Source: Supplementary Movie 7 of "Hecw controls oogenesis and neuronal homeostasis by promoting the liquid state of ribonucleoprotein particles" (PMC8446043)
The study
The authors study Hecw, a Drosophila ubiquitin ligase, and ask what it does in the ovary and in neurons, including for ribonucleoprotein (RNP) granules. They compare wild-type flies with flies lacking Hecw.

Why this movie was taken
It is one of two example FLIP (fluorescence loss in photobleaching) recordings from Hecw-knockout flies; two others show wild type. A live egg chamber, dissected from a 3-day-old female and mounted in oil, expresses Me31B::GFP, a marker of RNP granules that is also present in the cytoplasm. The GFP signal is shown here in red. One spinning-disk confocal view, 60x objective. According to the methods, five images were taken first, then a 4 x 4 µm square was bleached with the 488 nm laser every 5 s, 100 times, with an image every 2.5 s for about 8 min. No clock, scale bar or bleach outline is visible in the first and last frames; playback timing is uncertain.

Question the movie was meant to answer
During repeated bleaching of one small region, how does the Me31B::GFP signal behave over time in that region, in granules outside it and in the nearby cytoplasm?

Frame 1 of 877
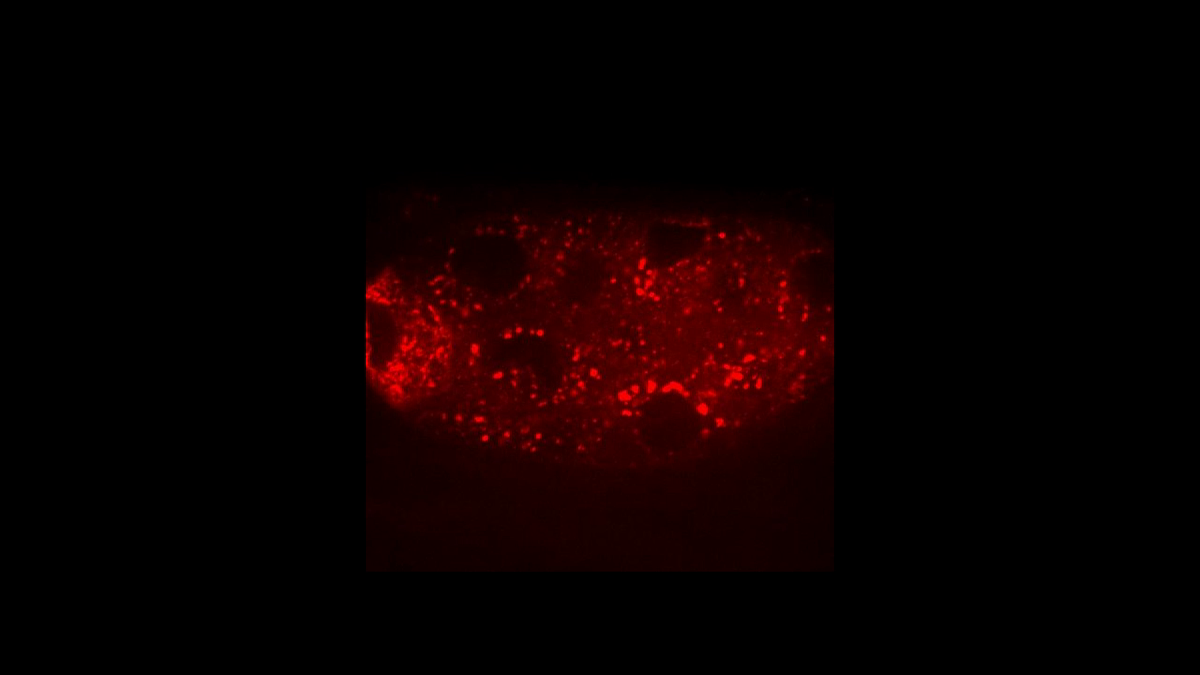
The egg chamber is a germline factory: polyploid nurse cells make mRNA and protein and pass them through ring canals to the oocyte. Me31B, a DDX6-family RNA helicase, packages many of these mRNAs with repressor proteins, and other work shows that this keeps them untranslated during transport. The resulting RNP granules have no membrane, so Me31B can in principle move between granule and cytoplasm; how freely depends on how liquid or gel-like the granule is.

FLIP tests this exchange. Repeatedly bleaching one small square makes it a sink: mobile Me31B that passes through goes dark, draining the connected cytoplasm, and distant granules fade only if they trade molecules with that pool. Granules that stay bright while the cytoplasm dims would be holding their Me31B. Here the question is asked without Hecw.

At the start, Me31B::GFP is split between dim cytoplasm and many granules, from tiny puncta to large, irregular, perhaps partly fused bodies. The largest hug the rims of nurse-cell nuclei, which exclude the marker and appear as dark voids, a place where newly exported mRNA could join them. The densely labelled compartment at one end is probably the oocyte, where Me31B accumulates. No bleached area is evident yet, so this serves as the baseline.

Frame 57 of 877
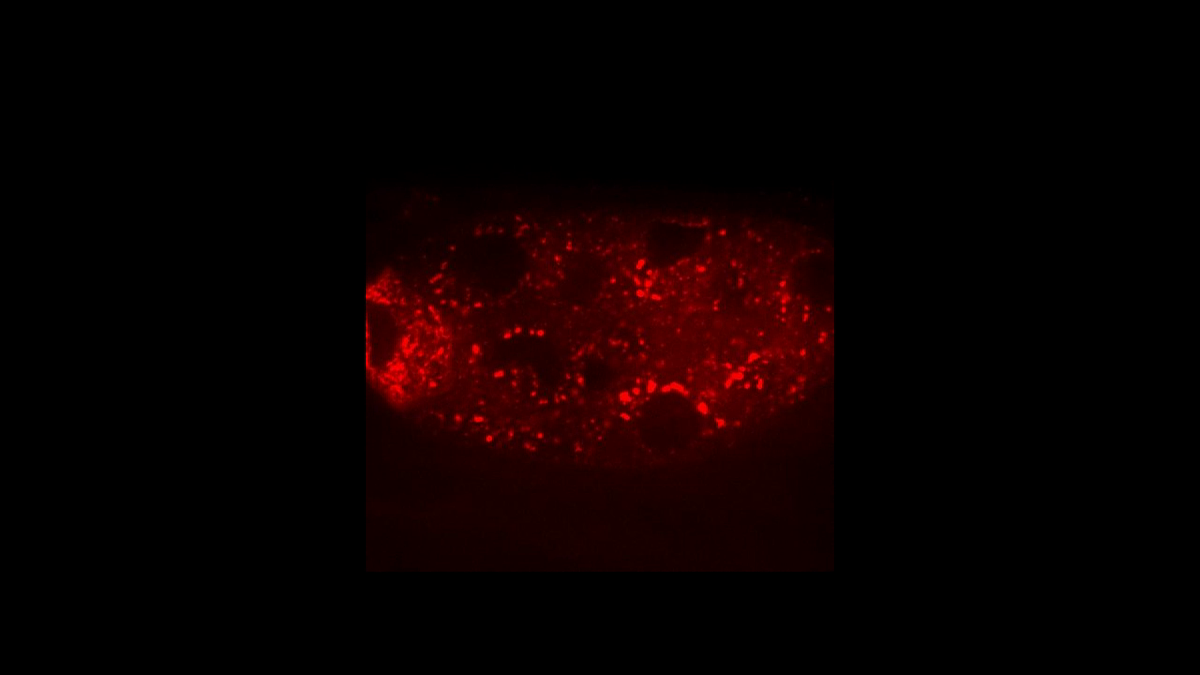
Bleaching has begun, giving the nurse-cell cytoplasm a local sink for Me31B::GFP. A bright granule between two nurse-cell nuclei persists through frame 21, then is replaced at frame 23 by a dark patch that also takes in the smaller puncta beside it. Signal there falls by more than half from one image to the next, straight after the five unbleached images, which fits the laser target and not a granule drifting out of focus.

The patch then brightens a little between pulses and darkens again with each one, so some unbleached Me31B flows in every few seconds, but far too little to refill it, and no comparable granule reforms there. The cytoplasm bordering the patch is already dimmer by about a fifth or more by frame 57, as expected if soluble Me31B diffuses into the sink. By contrast, the large granules on the rim of the neighbouring nucleus remain bright and keep their shapes. They may exchange Me31B slowly, but it is too early to separate slow exchange from too little time.

Several small puncta shift position, so some granules move as whole bodies, whereas the large perinuclear ones stay almost fixed, probably tethered or hemmed in. The presumed oocyte shows no clear loss.

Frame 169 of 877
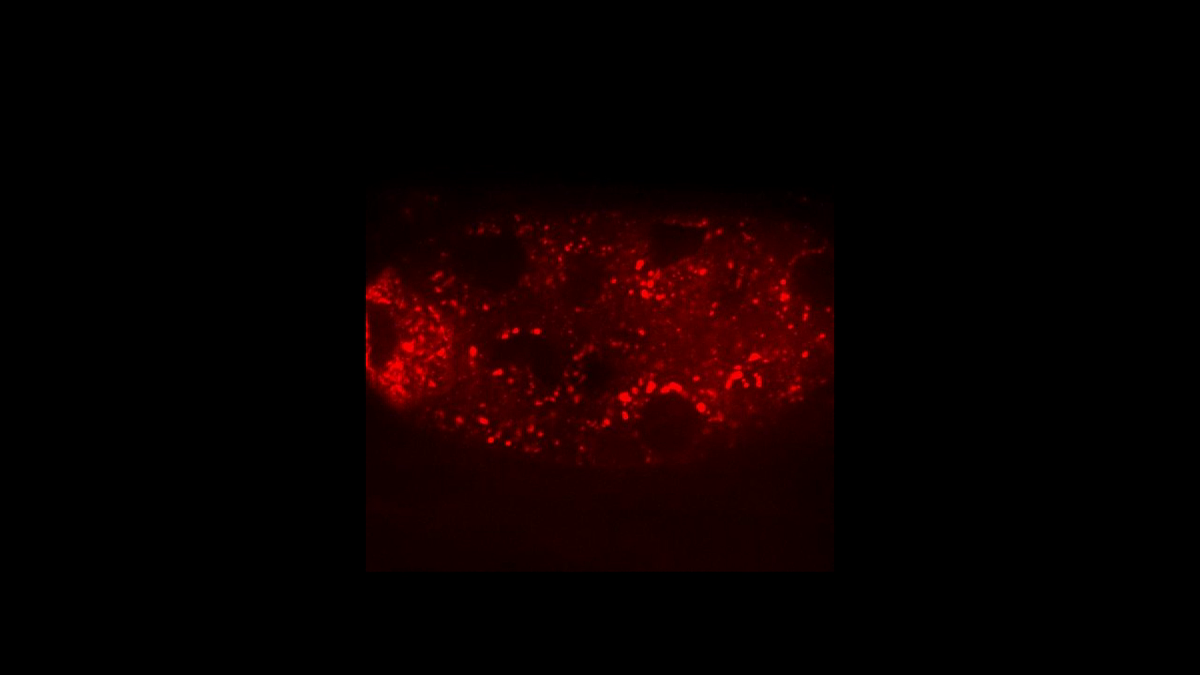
The nurse-cell cytoplasm is now losing Me31B::GFP faster than the large granules. The bleached patch stays dark, and the diffuse signal between it and the central cytoplasm dims gradually, while cytoplasm farther away, toward the end opposite the presumed oocyte, stays brighter. Soluble Me31B probably diffuses into the sink, with distance and nurse-cell membranes, pierced only by ring canals, slowing the loss beyond. Part of that unevenness was already present earlier, so it is not all due to bleaching.

The large perinuclear granules just beside the patch still shine strongly and largely keep their shapes, which favours slow exchange with the thinning pool. Saturated display could hide modest loss. A few small granules near the sink look fainter, but some puncta there also move, so exchange, passage through the laser and leaving focus cannot be separated.

Elsewhere, granules regroup: a cluster in the distant cytoplasm becomes more arched without obvious fading. The presumed oocyte stays bright.

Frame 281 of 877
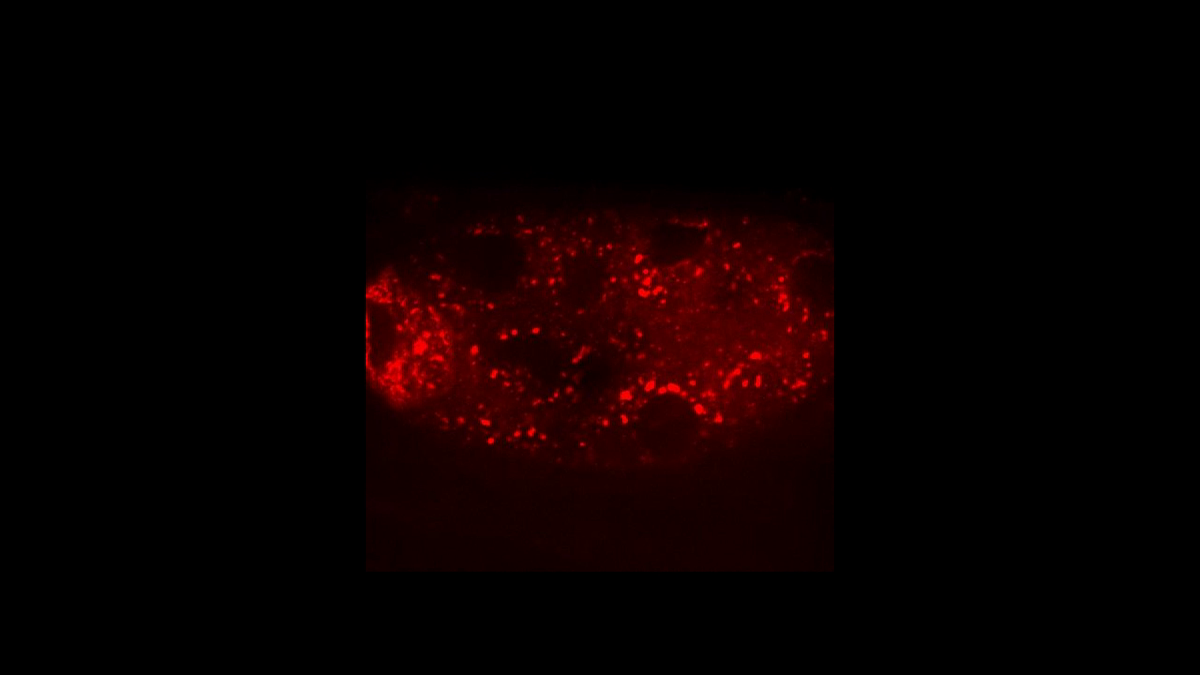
The soluble Me31B pool around the bleached patch keeps draining while the large granules hold their signal, so granule and cytoplasm are separating further. If the patch is the 4 µm square, cytoplasm about 6–12 µm from its centre has lost nearly half of its starting signal and cytoplasm at about 12–21 µm roughly a quarter. The brighter nurse-cell cytoplasm more than 30 µm away looks a touch dimmer, but no more than the background outside the egg chamber, so it is not measurably draining. Distance, nurse-cell membranes or a large reserve of unbleached Me31B could each confine the loss.

Large granules on the nearest nuclear rim and in the cluster across the cytoplasm still shine strongly. This strengthens the case that much of their Me31B exchanges slowly, though saturation may still hide partial loss. Several small puncta bordering the patch are fainter or gone, while a string beside it gathers into a compact streak that stays bright.

The arched distant cluster opens into an oblique row with separate bodies beside it, so its granules probably touch and rearrange without fully merging. The presumed oocyte reorganises internally but stays bright.

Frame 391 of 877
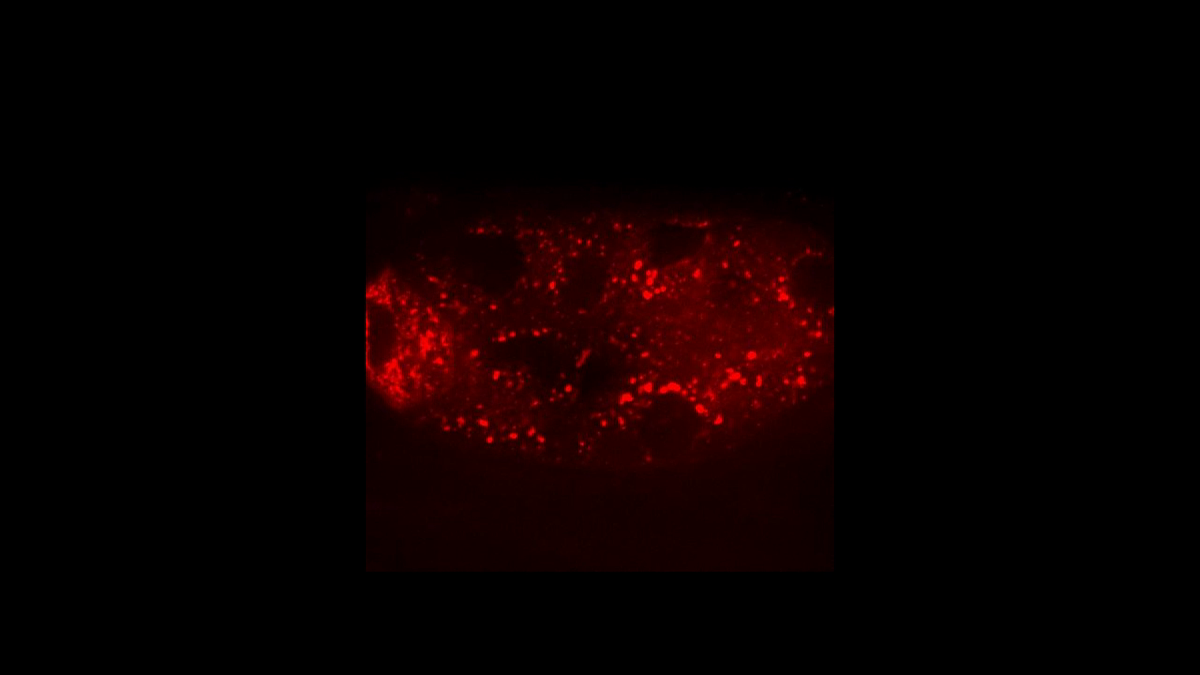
Granules are rearranging more visibly than they are losing Me31B, while the soluble pool keeps draining slowly around the sink. The distant cytoplasm has not measurably dimmed beyond the change in background, and it remains brighter than that around the dark patch, as it was before bleaching, so mobile Me31B has not evened out across the germline.

The large granules on the nearest nuclear rim remain bright and nearly fixed, which again favours slow exchange. Retention is not uniform, though: the streak at the edge of the patch keeps its place and outline but loses about a third of its signal between frames 281 and 391. That fits release of Me31B into depleted cytoplasm, though stray laser light at the patch edge could do the same. The compact granule on the presumed oocyte side of the sink shows no such loss.

In the distant cytoplasm, the oblique row shortens by about frame 336 into a compact, lobed body that is still irregular at frame 391. Its granules have drawn together without rounding up, as liquid droplets would, so they are probably viscous or gel-like, or merely touching. In the presumed oocyte, the largest bright body becomes more broken up, while the compartment stays strongly labelled.

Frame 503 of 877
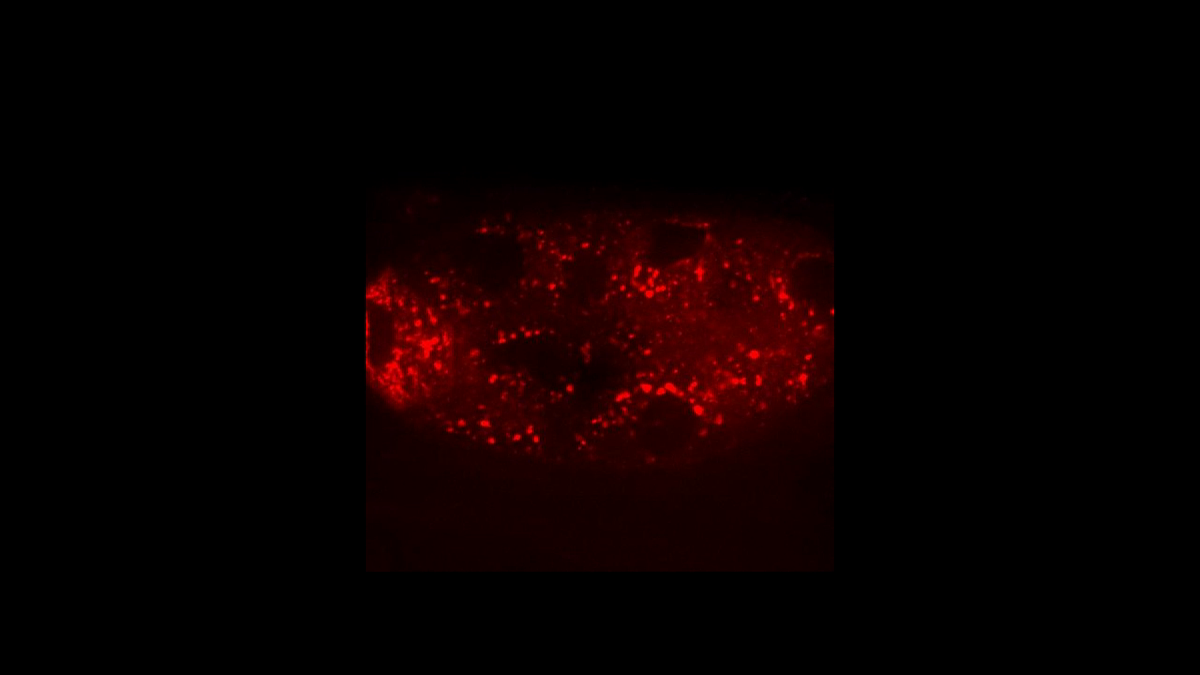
The granule at the edge of the sink is still losing Me31B while larger granules farther off keep theirs. The streak beside the dark patch dims by roughly a further fifth and loosens into a fainter, broken body that stays roughly in place. Its gradual fading fits release of Me31B into the depleted cytoplasm, but stray laser light at the patch edge or a slow focus shift could contribute. The diffuse pool changes little over this interval, so further drainage is slow.

Granules on the nearest nuclear rim remain bright, although one elongated body there resolves into two neighbours and another becomes thinner. In the distant cytoplasm, the central lobe of the compact body meets the granule beside it by about frame 405, forming a short bar, while the outer lobes blur and weaken. By about frame 489 the bar pinches back into two beads. This contact of roughly 50 s without rounding favours touching over true fusion: the granules probably adhere and are pulled apart by cytoplasmic movement or motors. In mature wild-type oocytes, too, Me31B bodies fuse and split slowly (PMC8555633). The cluster under the opposite nucleus rearranges too, with part stretching into a curved string without obvious loss. The presumed oocyte stays strongly labelled.

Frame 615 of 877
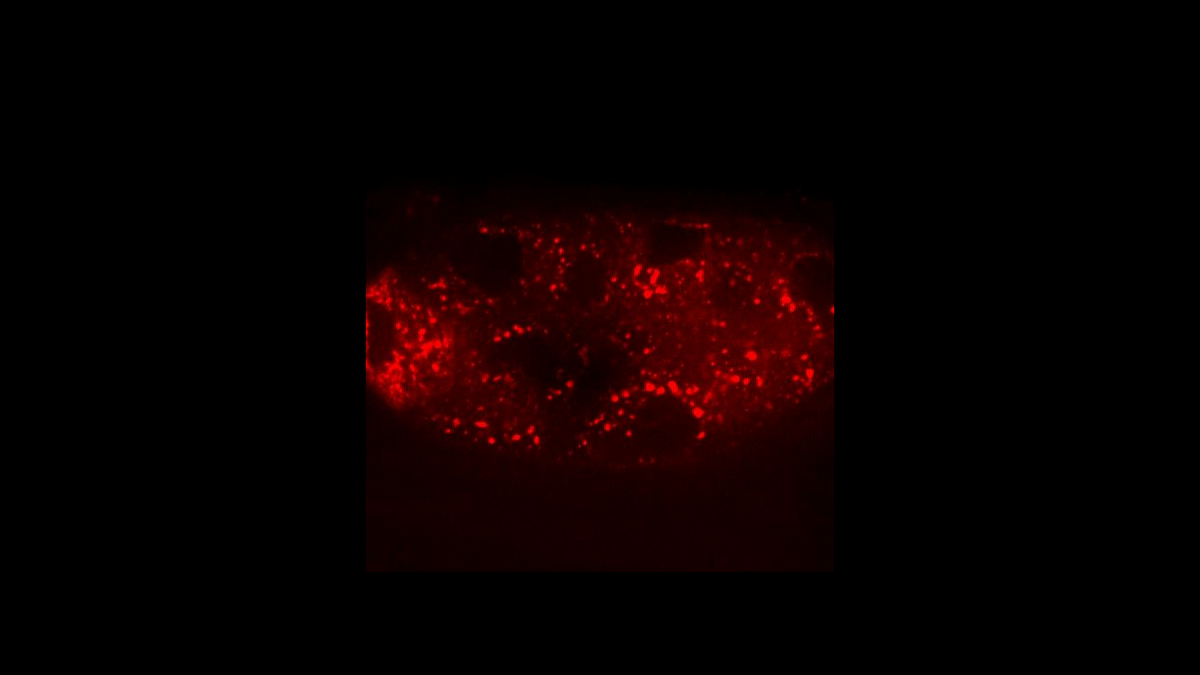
The streak at the edge of the sink keeps losing Me31B, while large granules hold most of theirs against a pool that is now only slightly dimmer than at frame 503. The loosened streak loses about half of its remaining signal without moving far, which again fits release into depleted cytoplasm, though stray bleaching or focus drift remains possible. Granules between the patch and the presumed oocyte do not follow it: the compact granule nearest the patch is almost unchanged, and the beaded row along the dim nucleus there is at least as bright as before. Nearby granules therefore differ in how fast they lose label.

On the nearest nuclear rim, an elongated body on the side facing the patch separates into two, and both stay bright, as do their larger neighbours. Under the opposite nucleus the reverse happens: separate granules draw into lumpy, elongated bodies that do not round up. Contacts therefore form and break while Me31B is retained, supporting adhesion between viscous or gel-like granules. The distant cytoplasm remains the brightest part of the nurse-cell pool and still shows no measurable drainage.

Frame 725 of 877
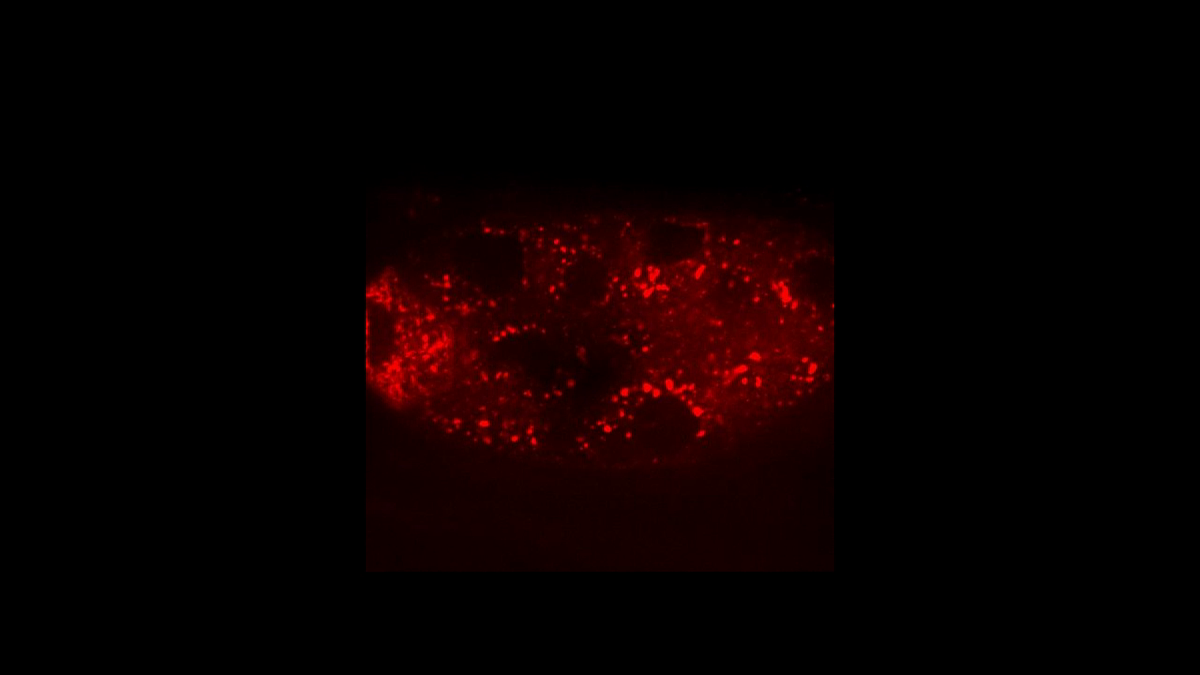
Large granules keep their Me31B while being reshaped, so molecular exchange still looks slower than movement of whole granules. In the distant cytoplasm, a compact granule draws out into an oblique, tapering body by about frame 670 and keeps that shape, reaching toward a bright neighbour without joining it. Faint streaks nearby run roughly the same way, so flow or pulling along the cytoskeleton may be stretching it. Beside the far nucleus, neighbouring granules pack into a lobed body that does not round up, again suggesting viscous or adhesive material.

Close to the sink, the compact granule on its presumed oocyte side dims by about a quarter at its peak and looks softer, so it may be leaving the focal plane as well as losing Me31B. The remnant of the faded streak holds almost steady over this interval, so it may retain a slow-exchanging fraction. One granule on the nearest nuclear rim, on the side facing the patch, looks larger and brighter, probably through regrouping or focus, which cautions against reading every brightness change as exchange. The soluble pool hardly changes.

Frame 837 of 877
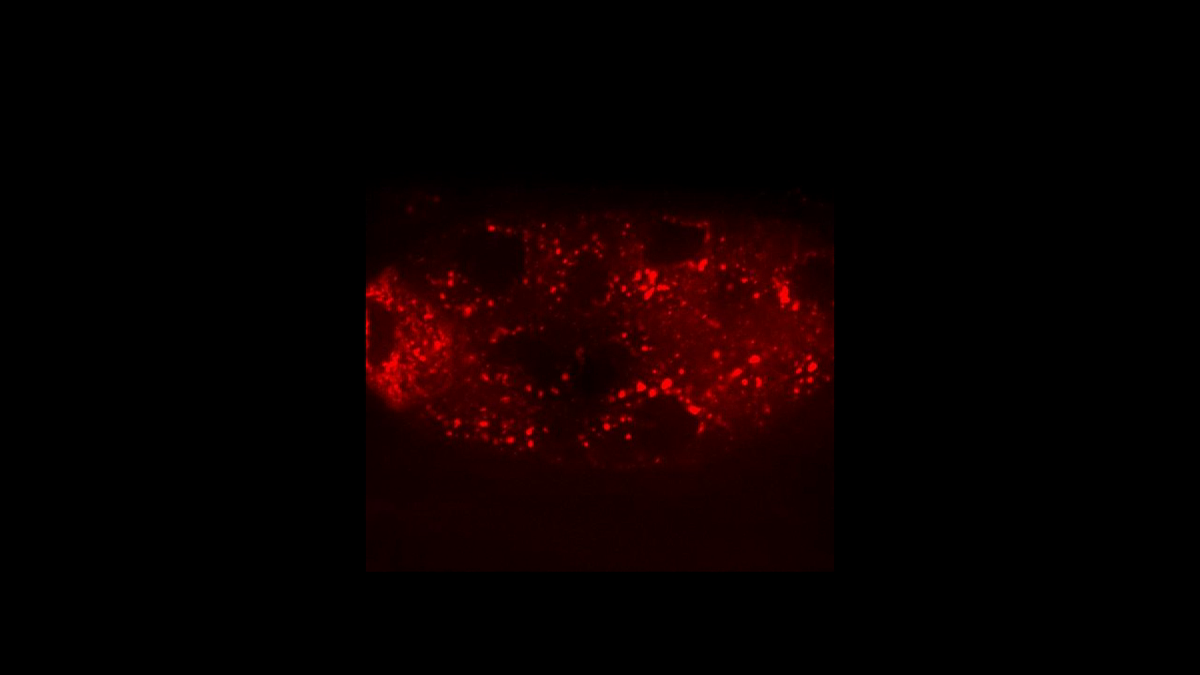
Large granules still hold Me31B near the end of bleaching, while brightness changes in the smaller granules around the sink now owe at least as much to focus and movement as to exchange. The beaded row along the dim nucleus between the patch and the presumed oocyte, steady until now in depleted cytoplasm, loses about 40% of its signal from frame 725 and its beads blur together. Such a late, quick change, while the soluble pool scarcely moves, fits the row leaving the focal plane better than gradual release, although release could add to it. The compact granule closer to the patch sharpens and regains some brightness by about frame 781, so part of its earlier dip was probably focus. The old streak weakens further, at the patch edge.

On the nearest nuclear rim, a chain of small bodies beside a large granule thins out by about frame 781, and that granule later looks broader. It may have absorbed some of them, but the chain could equally have dispersed or left focus. In the distant cytoplasm, the tapering body loses its tail and shortens, so its stretching was temporary, and a rounded granule comes up where there was only a blur, probably by moving into focus. The lobed cluster under the opposite nucleus remains unfused, and the soluble pool dims only slightly.

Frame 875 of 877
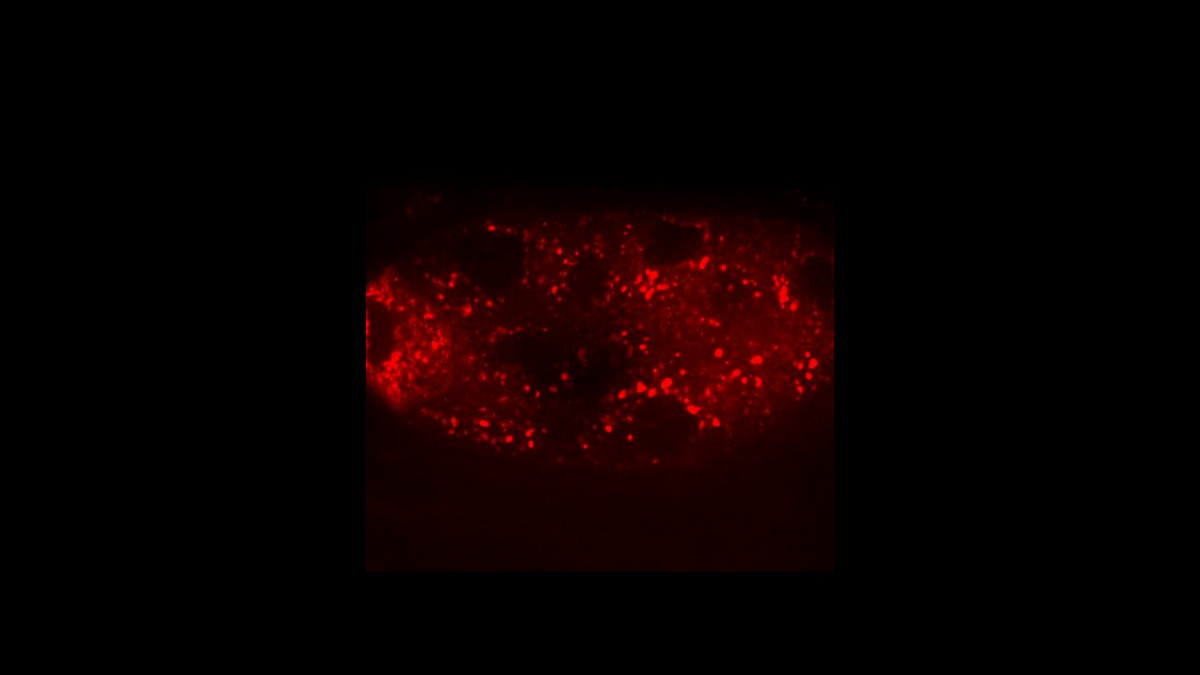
The recording ends with the germline's Me31B still divided unevenly: the bleached patch is dark, the nearby cytoplasm is depleted, the distant cytoplasm is close to its starting level, and most large granules remain bright. The soluble pool barely changes over this last interval. Large bodies on the nearest nuclear rim and under the opposite nucleus hold their signal and positions, so much of their Me31B has probably exchanged slowly throughout. The beaded row toward the presumed oocyte fades further while remaining blurred, probably still slipping out of focus, and the old streak leaves a weak trace, consistent with a retained fraction.

On the nearest nucleus's side away from the sink, a compact bright granule appears where there was only a faint streak. It starts as a dim wedge by about frame 845, brightens by 861 and is compact by 867, some 13 s in all. Its speed suggests that a labelled body moved into focus or small granules gathered, and not fresh assembly from soluble Me31B. Slow exchange does not by itself point to the loss of Hecw, because Me31B granules in other, wild-type egg chambers also recover little after bleaching (PMC8555633); matched wild-type measurements are needed.

